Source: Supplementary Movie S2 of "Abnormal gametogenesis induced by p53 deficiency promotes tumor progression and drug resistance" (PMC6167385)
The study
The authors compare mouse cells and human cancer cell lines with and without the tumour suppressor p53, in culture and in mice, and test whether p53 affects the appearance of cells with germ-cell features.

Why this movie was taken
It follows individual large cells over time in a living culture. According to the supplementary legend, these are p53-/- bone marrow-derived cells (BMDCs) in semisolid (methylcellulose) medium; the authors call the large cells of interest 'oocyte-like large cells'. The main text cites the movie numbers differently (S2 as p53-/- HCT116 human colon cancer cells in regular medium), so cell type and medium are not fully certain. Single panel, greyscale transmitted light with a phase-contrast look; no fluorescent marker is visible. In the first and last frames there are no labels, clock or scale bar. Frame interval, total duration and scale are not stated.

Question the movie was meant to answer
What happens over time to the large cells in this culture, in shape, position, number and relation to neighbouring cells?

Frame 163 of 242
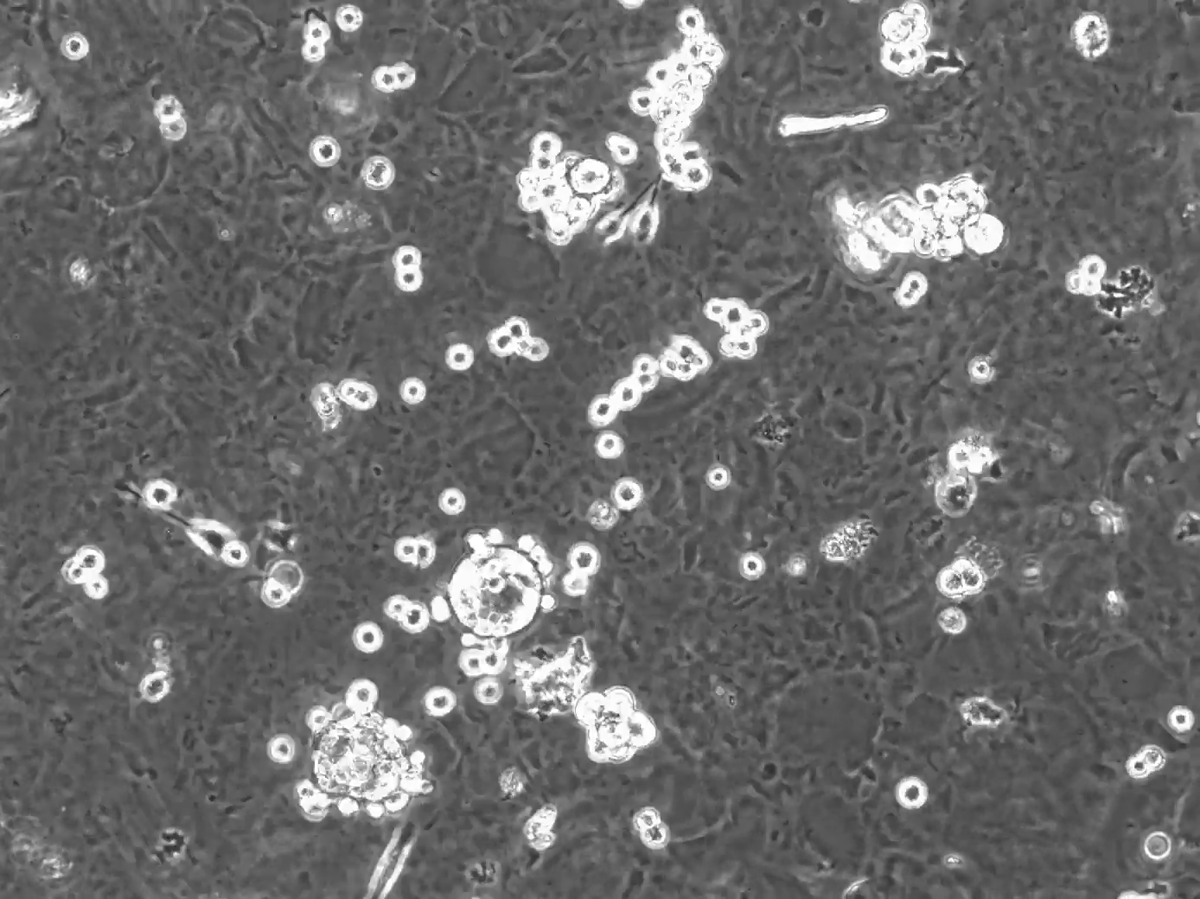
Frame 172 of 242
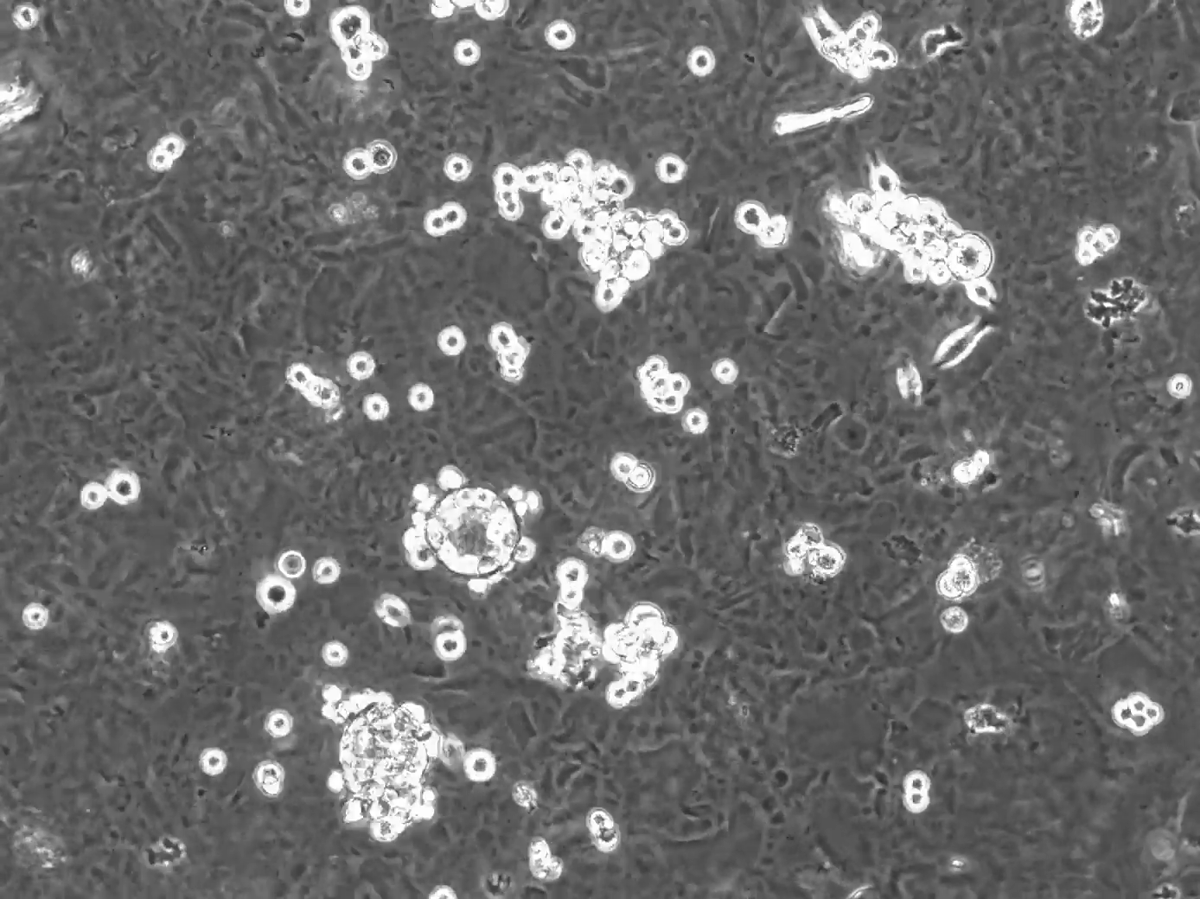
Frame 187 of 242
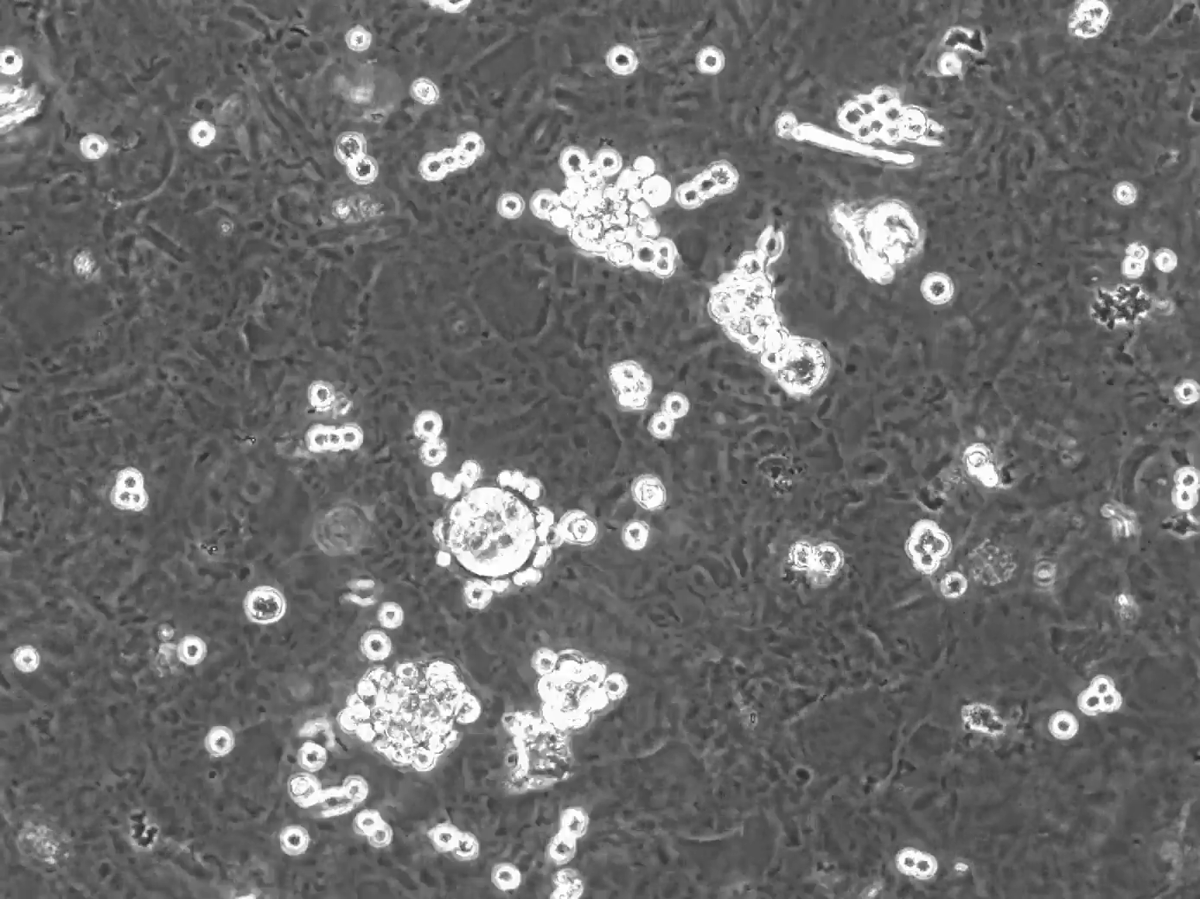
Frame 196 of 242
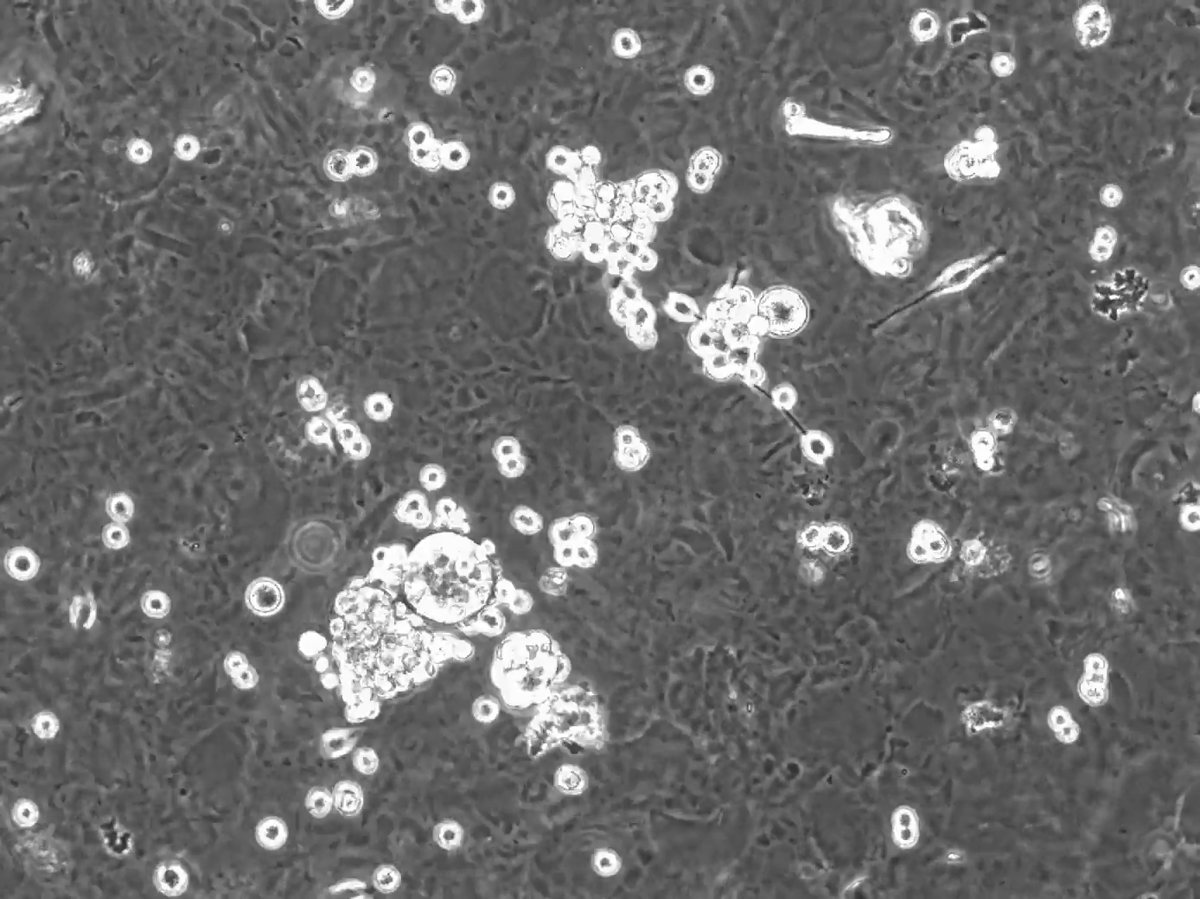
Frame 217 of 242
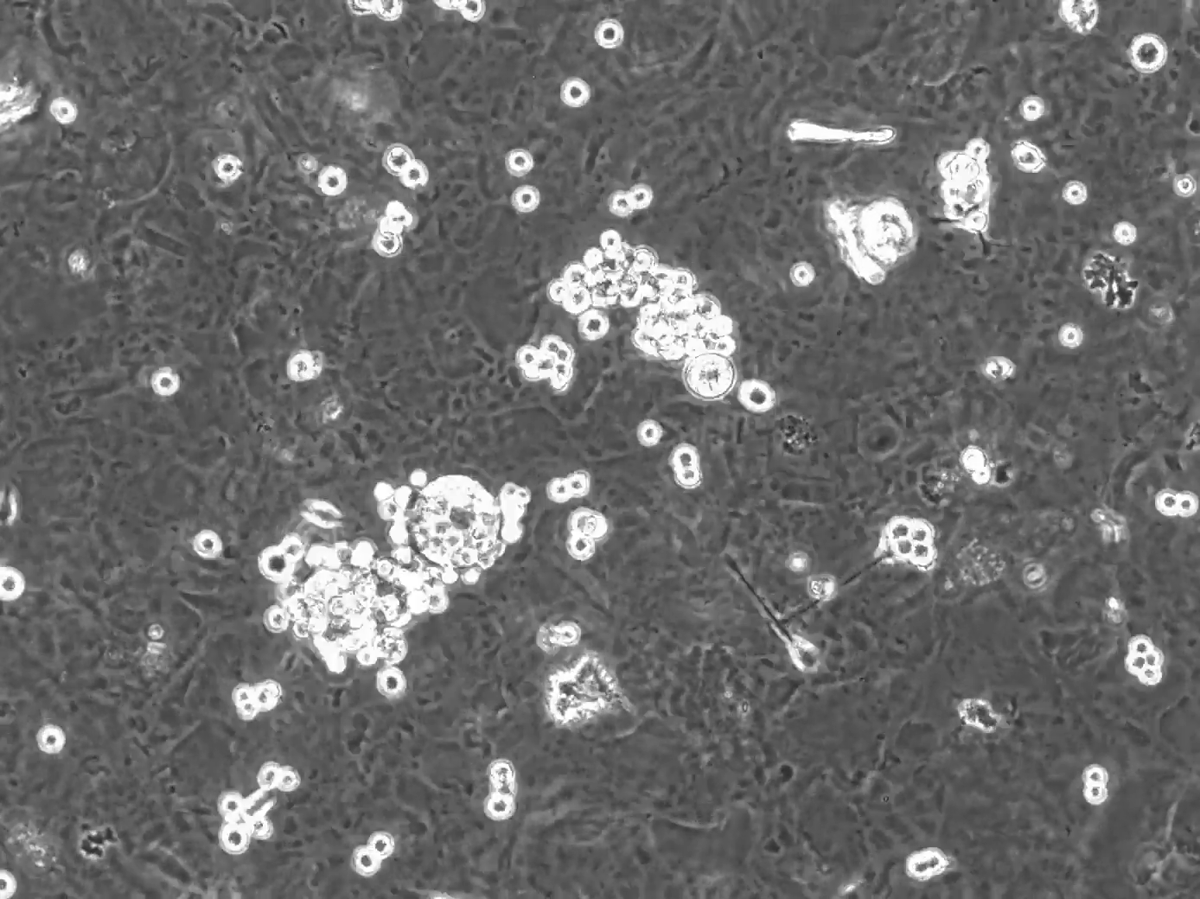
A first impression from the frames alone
Several round compartments become conspicuous inside the large cell once it is coated. Seen: at 110-131 the cell mostly shows one broad dark centre, whereas at 166, 193, 214 and 217 it shows several to many discrete dark discs, with dark-centre views recurring at 159, 172 and 200. Many discs are close in scale to the dark centres of neighbouring small cells, and the later views coincide with a heavy coat. Established knowledge: in marrow, megakaryocytes are very large and can harbour other blood cells (emperipolesis); tumour cells can enclose neighbours; polyploid giants can have several nuclei. Inference: live cells entering or leaving, multiple nuclei or vacuoles are all possible. The strongest mundane alternative is coat cells lying on top and seen face-on.

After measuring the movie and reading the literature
Dots on giant cell are probably surface neighbours
In the one giant marrow-culture cell measured, the dark discs that seem to appear inside it were already there earlier and are best explained as small cells stuck to its outside and seen face-on, although true internal bodies cannot be excluded without depth imaging.

The test that would decide this, depth imaging with a membrane dye, cannot be run on this movie, and single discs could not be followed from frame to frame. What follows concerns one giant cell in 127 frames.

A large round cell drifts among many small cells in a p53-null marrow culture, and some of these stick to it. The first reader saw one broad dark centre at frames 110-131 and several discs later, and asked whether bodies had appeared inside.

The discs are real, but the order of events is not as described. Frames 91-106 already show a median of 7 discs, the same as 201-221, with a dip to 4-5 between. Frame 127 has 10 and frame 131 has 1. Small cells were attached long before frame 145. About two detections per frame may be speckle, judging by an uncoated giant in another movie.

The best reading, at about 70%, is that the discs above that floor are mostly coat cells on the giant's face. They match free small cells in core size, though the detector favours that size, and they lie more often on the coated side (668 discs, three of three time windows). When a bare side shows, as at 130-132 and 150-152, the centre is clear and discs form a crescent beside attached cells. Haloed cells can be seen over the dark centre at 162-164, and one overlaps the outline at 143-147. Rolling of an unevenly coated body would explain this, but rolling is inferred.

Several measurements do not help this reading. Discs are spread nearly evenly instead of crowding toward the rim, the frame-by-frame link to coverage is weak (rho 0.19), centroid correlations are weak, and the side effect is small, with overstated p-values. Cells entering where they attach would also lie on the coated side. Internal nuclei, vacuoles or cells remain possible.

The source paper shows a comparable giant with many compartments in Fig. 1g and calls such cells embryo-like; its legend says this movie leads to cell spheres. In the parts I read it does not discuss overlying neighbours. The giant is still one body at frame 242. Megakaryocytes are known to take in marrow cells (PMC6494422), but no marker here identifies one and no entry was seen. The useful lesson is a caution: in transmitted light, attached neighbours can mimic a many-celled interior.

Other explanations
1. Multiple nuclei, blastomere-like cells or vacuoles (about 12%). For: the paper's Fig. 1g shows a marrow-culture giant with many round compartments in phase contrast and dark holes in GFP; flat disc density. Against: the count falls to 0-1 and recovers within a few frames, and disc side follows the coat. Rotation could hide a clustered set, so not excluded.
2. Living cells inside, emperipolesis or entosis (about 8%). For: marrow setting, known precedent; side link also predicted. Against: 0 entries or exits seen, but these could not have been tracked, so the zero carries little weight.
3. Cytoplasmic speckle, lens effects, saturation or compression as the main cause (about 8%). For: median 2 detections on an uncoated giant. Against: coated medians are 4-7 with up to 11, and halo-ringed cells are visible.
4. Focus change alone (<2%). Against: focus is comparable across 91-221 while counts swing within a few frames.

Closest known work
Nearest known: PMC6494422 (passages opened). Murine megakaryocytes of 20-100 um enclose marrow cells, in about 20-40% of cultured megakaryocytes, some transits in minutes, shown by confocal. Same: a giant with small marrow cells. Differs: enclosure and lineage proven there; neither is shown here.
PMC6167385 (source, opened): same culture, many-compartment giants read as embryo-like; no coat or time analysis found.
PMC7308273 (passages opened): oocyte-like cells recruit a coat of somatic cells. Differs: goat ES cells, no discs.
PMC2275831 and PMC2275925 (abstracts only): thymic rosettes (cells attached) and nurse cells (cells enclosed), the same distinction in thymus.
PMC8334289 (abstract only): irradiation-induced polyploid giants with progeny; a different system.
Left as new: only a caution about reading this movie, not a new biological result.

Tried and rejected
Rim coverage as a frame-by-frame predictor: weak (rho 0.19). Centroid vector correlation: weak (0.23, 0.09). Tracking discs by in-plane rotation: too little correlation (0.36 against 0.28; positive control 0.88), so entry or exit cannot be followed. Radial density: nearly flat, does not favour a surface shell. Core-size match: limited by detector tuning. A first automatic tracker drifted off the cell and was replaced with anchored tracking. Focus alone and duplicate frames rejected.

